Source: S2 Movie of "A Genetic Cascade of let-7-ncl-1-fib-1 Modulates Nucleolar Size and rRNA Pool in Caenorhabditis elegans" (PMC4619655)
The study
The authors use mutants, RNAi and GFP reporters in the nematode Caenorhabditis elegans to ask how nucleolar size is controlled. One protein they follow is FIB-1 (fibrillarin), a nucleolar protein that processes pre-rRNA; one mutant they use is ncl-1, known for enlarged nucleoli.

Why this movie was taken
It is a fluorescence time-lapse of an embryo of strain cguIs1 during early development. This strain has the wild-type (N2) background and carries an integrated, multi-copy transgene in which the fib-1 promoter and fib-1 3' UTR drive a FIB-1::GFP fusion. Brightness in the single greyscale panel reports FIB-1::GFP. S1 Movie is the matching phase-contrast recording and S3 Movie the pseudo-colour version. Embryos of the ncl-1 mutant carrying the same transgene were also imaged for comparison. Widefield inverted microscope, 25x water objective, EMCCD camera. The methods give 30 s recording intervals, but the interval between the movie's frames is not confirmed; no clock or scale bar is visible in the frames supplied.

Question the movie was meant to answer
What is the level of FIB-1::GFP in an embryo with normal ncl-1 over early development, and does it change?

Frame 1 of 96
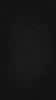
The system is a *C. elegans* embryo inside its eggshell, where rapid cleavages divide the egg cytoplasm among ever smaller cells. Fibrillarin (FIB-1) is the methyltransferase of box C/D snoRNPs, which modify and help process pre-rRNA. It normally concentrates in nucleoli, which assemble in interphase around rDNA and disperse at mitosis. From other work, early embryos rely heavily on maternal ribosomes and mRNAs, and endogenous fibrillarin first gathers into nucleoli at about the 6- to 8-cell stage, as zygotic transcription begins [PMC3388055]. NCL-1, a TRIM-NHL protein related to fly Brat, restrains nucleolar size and rRNA production. Because this reporter carries the fib-1 promoter and 3' UTR, its level can reflect control of both transcription and mRNA, and the movie asks how much FIB-1::GFP accumulates while NCL-1 is functional.

At the start, the embryo shows very little FIB-1::GFP: its body is only a faint, diffuse haze over background, with no resolvable nuclei or nucleolar spots. Some of that haze may be autofluorescence from yolk and cytoplasm. The egg probably inherited little fusion protein, either because its translation is repressed or because multi-copy transgenes are often silenced in the germline. The fluorescence does not outline cells, but the matching phase-contrast recording opens on only a few large ones, so mature nucleoli may not yet be due. Weak signal and heavy compression could also hide small ones.

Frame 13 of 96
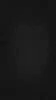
The embryo is still holding FIB-1::GFP at or near the detection limit, with no convincing accumulation over this interval. Its diffuse haze is marginally brighter than at the start, but the area outside the eggshell has brightened by about as much, so the rise cannot be credited to new fusion protein. No cell resolves a nucleolar spot that persists, and the cell cycles that should be under way leave no readable trace in this channel.

A steady, low haze fits an embryo that carries little maternal fusion protein and is not yet making much of its own, though autofluorescence could account for most of it. Any synthesis that has begun would also be seen late, because newly made GFP must fold and mature its chromophore before it fluoresces. The low level therefore does not show that the transgene is silent, nor can it yet be attributed to NCL-1 without the mutant comparison.

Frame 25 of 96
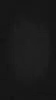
The embryo still shows no measurable build-up of FIB-1::GFP. Its haze stays at about the same level throughout the interval, and the slightly broader edge of the haze now is no larger than the blocky compression flicker. No nucleus or nucleolar spot emerges and persists.

This flat signal says something about protein balance. Early *C. elegans* embryos cleave without growing, so division does not dilute a protein across the embryo as a whole. Mature fluorescent fusion protein is therefore either not being made in detectable amounts or being made no faster than it is lost. The diffuse pattern also weakens the case for a large pool of fusion protein, since fibrillarin would be expected to gather in interphase nucleoli once these form. Autofluorescence, perhaps with a little dispersed or out-of-focus FIB-1::GFP, probably explains most of the haze. Small, dim nucleoli could still go unseen.

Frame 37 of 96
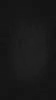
The embryo remains in the same low-FIB-1::GFP state, with no visible build-up more than a third of the way through the recording. Its haze neither brightens nor resolves into nuclei or nucleolar spots, and the slight retreat of its edge is too small and blocky to read as loss of protein or as the embryo changing shape.

The continuing plateau argues against a strong early burst of reporter synthesis, but does not separate low transcription from repressed translation of maternal mRNA. Slow synthesis could also be masked by turnover of the fusion protein or by bleaching from repeated exposure. The reporter's darkness does not mean the cells lack fibrillarin: endogenous, untagged FIB-1 is invisible here and could be supporting rRNA processing. A flat baseline with normal NCL-1 is compatible with NCL-1 restraining FIB-1, but only the mutant embryos can test that.

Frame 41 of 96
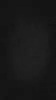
The embryo's haze begins to edge above its plateau, a possible first hint that FIB-1::GFP is accumulating. Over this short interval the body's excess over the area outside the eggshell rises by about a tenth, to just above the range it held before, while the outside stays the same. The gain is slight and diffuse, and no cell shows a nucleus or a persistent nucleolar spot.

If zygotic production of the reporter has begun, its output is still very small, recent or dispersed. Newly made fusion protein would first add to a diffuse pool in cytoplasm and nucleoplasm, so a general rise could precede visible nucleoli, but a change in autofluorescence or out-of-focus light could look the same at this level. Fibrillarin's concentration in nucleoli should in time make synthesis easier to detect as spots, so spots that persist from frame to frame would be the more convincing sign of accumulation.

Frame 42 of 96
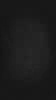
The embryo shows a general lift in its haze in a single frame step, but this is not evidence that FIB-1::GFP has jumped. The body and the area outside the eggshell brighten by the same proportion, about 13 percent, and no cell gains a nucleus or a nucleolar spot. New protein would brighten the embryo alone, so a brief change in illumination or exposure explains the step better.

Newly made fusion protein would also be expected to rise gradually, as translation and chromophore maturation proceed across many cells, and then to concentrate in nucleoli. The slight rise in the last note is therefore neither strengthened nor weakened by this step. If reporter synthesis has begun, the embryo should keep brightening relative to its surroundings once the overall level settles; a return to the earlier contrast would favour a plateau.

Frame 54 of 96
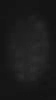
The embryo now gives the first clear sign that FIB-1::GFP is accumulating. Its brief overall flash ends at once, yet the body stays brighter relative to the area outside the eggshell and goes on gaining, so a slow diffuse rise comes before any pattern. About halfway through the interval the even haze starts to break up: a patch emerges near one end, then others along one flank and toward the opposite end, and they persist and strengthen while the outside gets no brighter. By the end about ten can be told apart, and the body's excess over background is about half again what it was at the start of the interval.

A diffuse rise followed by local brightening fits new fusion protein maturing and then collecting in nuclei and their nucleoli, probably as zygotic transcription of the transgene takes effect, although release of maternal mRNA from repression would look similar. The patches are about the size of nuclei rather than nucleoli, so each is probably the blurred light of one nucleus. Their uneven distribution could reflect differences between cells or simply which nuclei lie nearer focus. The gain is still small.

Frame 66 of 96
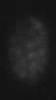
The embryo is now clearly accumulating FIB-1::GFP: its signal above background rises by more than half over this interval. The earlier patches strengthen gradually and new ones appear through the middle and opposite end, until about fifteen stand out at once, while the area outside the eggshell stays dark. Many cells, rather than one founder group, therefore seem to carry the fusion protein, although one side near the first end stays dim, through either lower expression or poorer focus.

The patches persist for several frames and a few tighten into brighter centres, as expected if new FIB-1 enters nuclei and gathers on nucleoli assembling around active rDNA. Zygotic transcription probably drives the rise, with translation and GFP maturation delaying it, but derepressed maternal mRNA remains possible.

In the last few frames, most patches soften while the haze between them brightens and the total keeps rising, so the protein is spreading rather than being lost. Nucleoli dispersing as many cells enter mitosis together would do this, and the matching phase-contrast recording keeps its fine texture, which argues against a large focus shift. Normal NCL-1 evidently permits accumulation; whether it limits the amount needs the mutant.

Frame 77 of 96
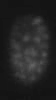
The embryo passes from a diffuse to a strongly patchy distribution of FIB-1::GFP, while its total signal climbs faster than before. Its earlier patches first blur, within two frames, into an almost even haze without the body darkening; one or two in the middle stay concentrated longest. New patches then emerge and strengthen steadily until about twenty lie along both flanks, through the middle and toward the far end, more than before the blur. Dispersal during a near-synchronous round of mitosis, followed by return of fibrillarin to more numerous daughter nuclei and re-forming nucleoli, best explains this sequence, and the cells holding the last patches would be out of step with the rest. The divisions themselves are not seen, so this remains an inference; the matching phase-contrast recording shows no obvious loss of focus during the blur.

Redistribution alone would sharpen patches without raising the whole-embryo signal, so the added brightness points to continuing synthesis and GFP maturation, probably fed by rising zygotic transcription. Dark gaps now separate many patches, which fits nuclear or nucleolar enrichment, though individual nucleoli remain unresolved. One side near the first end still lags, so cells may differ in expression, cycle phase or depth.

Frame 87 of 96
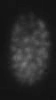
The embryo keeps accumulating FIB-1::GFP, and the protein now lies in smaller, more numerous concentrations across most of the body. Its middle and far half brighten while the area outside the eggshell stays dark, so synthesis and GFP maturation are probably still outpacing loss. Finer patches would fit smaller, more closely packed nuclei after further divisions, but no division can be followed and nucleoli remain unresolved.

Several patches can be tracked as they move. The brightest drifts steadily across the midline while the one near the first end slides along its flank, and others hardly shift. Such unequal motion suggests cells rearranging, although the embryo rolling inside its shell could contribute. Most patches persist without a general blackout or blur, as expected if divisions are asynchronous. Late on, those at the far end soften into haze, through mitotic dispersal or defocus.

The lagging side near the first end gains some signal along its flank, so its dimness is not complete silence, but its interior still trails.

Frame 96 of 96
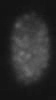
The embryo ends with its highest overall FIB-1::GFP signal, though the climb slows somewhat and much of the protein is now diffuse. Its patches first hold or tighten into rounder spots, including a prominent one near the first end; that spot then fades and most patches along the same flank merge into an even haze. The body stays bright as the gaps fill, so the protein has apparently spread rather than been lost. This is the second broad spread, about 28 frames after the first, as a further near-synchronous round of mitosis would produce; it is less complete, and crowded nuclei or nuclei leaving focus could add to it.

Elsewhere, some cells keep concentrated protein. A mid-body spot persists and a neighbour strengthens beside it; they could be sister nuclei, but no division is visible. The lagging side gains a distinct spot and now matches the opposite flank, so its dimness was at least partly delay or depth.

Overall, FIB-1::GFP stays near background for a little over a third of the recording, then climbs to seven or eight times the plateau haze, probably through zygotic expression. Only the mutant comparison can show whether NCL-1 limits it.

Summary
The *C. elegans* embryo cleaves without growing, so division alone does not dilute a protein across the whole embryo; its level reflects supply, synthesis and loss. Fibrillarin modifies and helps process pre-rRNA, normally gathering in interphase nucleoli and dispersing at mitosis. Times are frame numbers, because the interval is unconfirmed.

From frame 1, when phase contrast shows only a few large cells, to about frame 36, the embryo holds FIB-1::GFP near the detection limit, as a flat, faint haze that may be largely autofluorescence. A slow, diffuse rise follows, apart from a brief brightening at frame 42 that affects the surroundings equally. Nucleus-sized patches appear from about frame 48; some ten are distinct by 54 and about fifteen near 63. Nearly all blur by frame 68 while total signal climbs, and by frame 77 more patches fill most of the body. By frame 87 they are finer and some move. At frame 96 signal is highest and again partly diffuse, with a few concentrated spots. Zygotic transcription probably drives the rise, although derepressed maternal mRNA could contribute. Neither divisions nor individual nucleoli are resolved.

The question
The movie partly answers the question. In this embryo with normal ncl-1, FIB-1::GFP does change: it stays near background for the first 36 or so frames, begins a slight diffuse rise by about frames 37 to 43, becomes clear by frame 54, and ends seven to eight times above the early haze, measured as excess over the area outside the eggshell (77, 96). That area stays dark meanwhile, so the late rise is convincing.

The absolute level is not measurable, because there is no calibration, autofluorescence control or confirmed timing, and compression could hide weak early signal. One embryo also cannot show variability. In adult worms loss of ncl-1 raises FIB-1::GFP [PMC5582349], but whether NCL-1 keeps the embryonic level low requires ncl-1 embryos imaged identically; this movie cannot show it.

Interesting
1. The embryo turns on visible FIB-1::GFP late, diffusely from about frame 37 and in patches from about 48. Endogenous fibrillarin forms nucleoli by the 6- to 8-cell stage, whereas a nucleostemin GFP fusion was reported only from about 18 cells [PMC3388055], so the delay may belong to the zygotic reporter, to GFP maturation, or to repressed maternal mRNA. The late rise is well supported, its cause uncertain. Crossing reporter males to non-transgenic hermaphrodites, with single-molecule FISH for gfp mRNA, would separate zygotic from maternal supply.

2. The protein alternates between patches and haze without overall darkening, at frames 64 to 70 and again before frame 96. Cells may disperse nucleolar fibrillarin in near-synchronous mitoses. Confidence is moderate for the first: patches return in greater number, and phase contrast shows no obvious focus loss. It is lower for the second, which is incomplete. Confocal stacks with a histone::mCherry marker would test this.

3. One side near the first end lags, then gains a distinct spot and matches the opposite flank by frame 96. Cells there may express later, cycle differently or lie deeper. Confidence is moderate for the lag, low for a lineage difference. Lineage tracing with depth-corrected nuclear intensities in several embryos would decide.

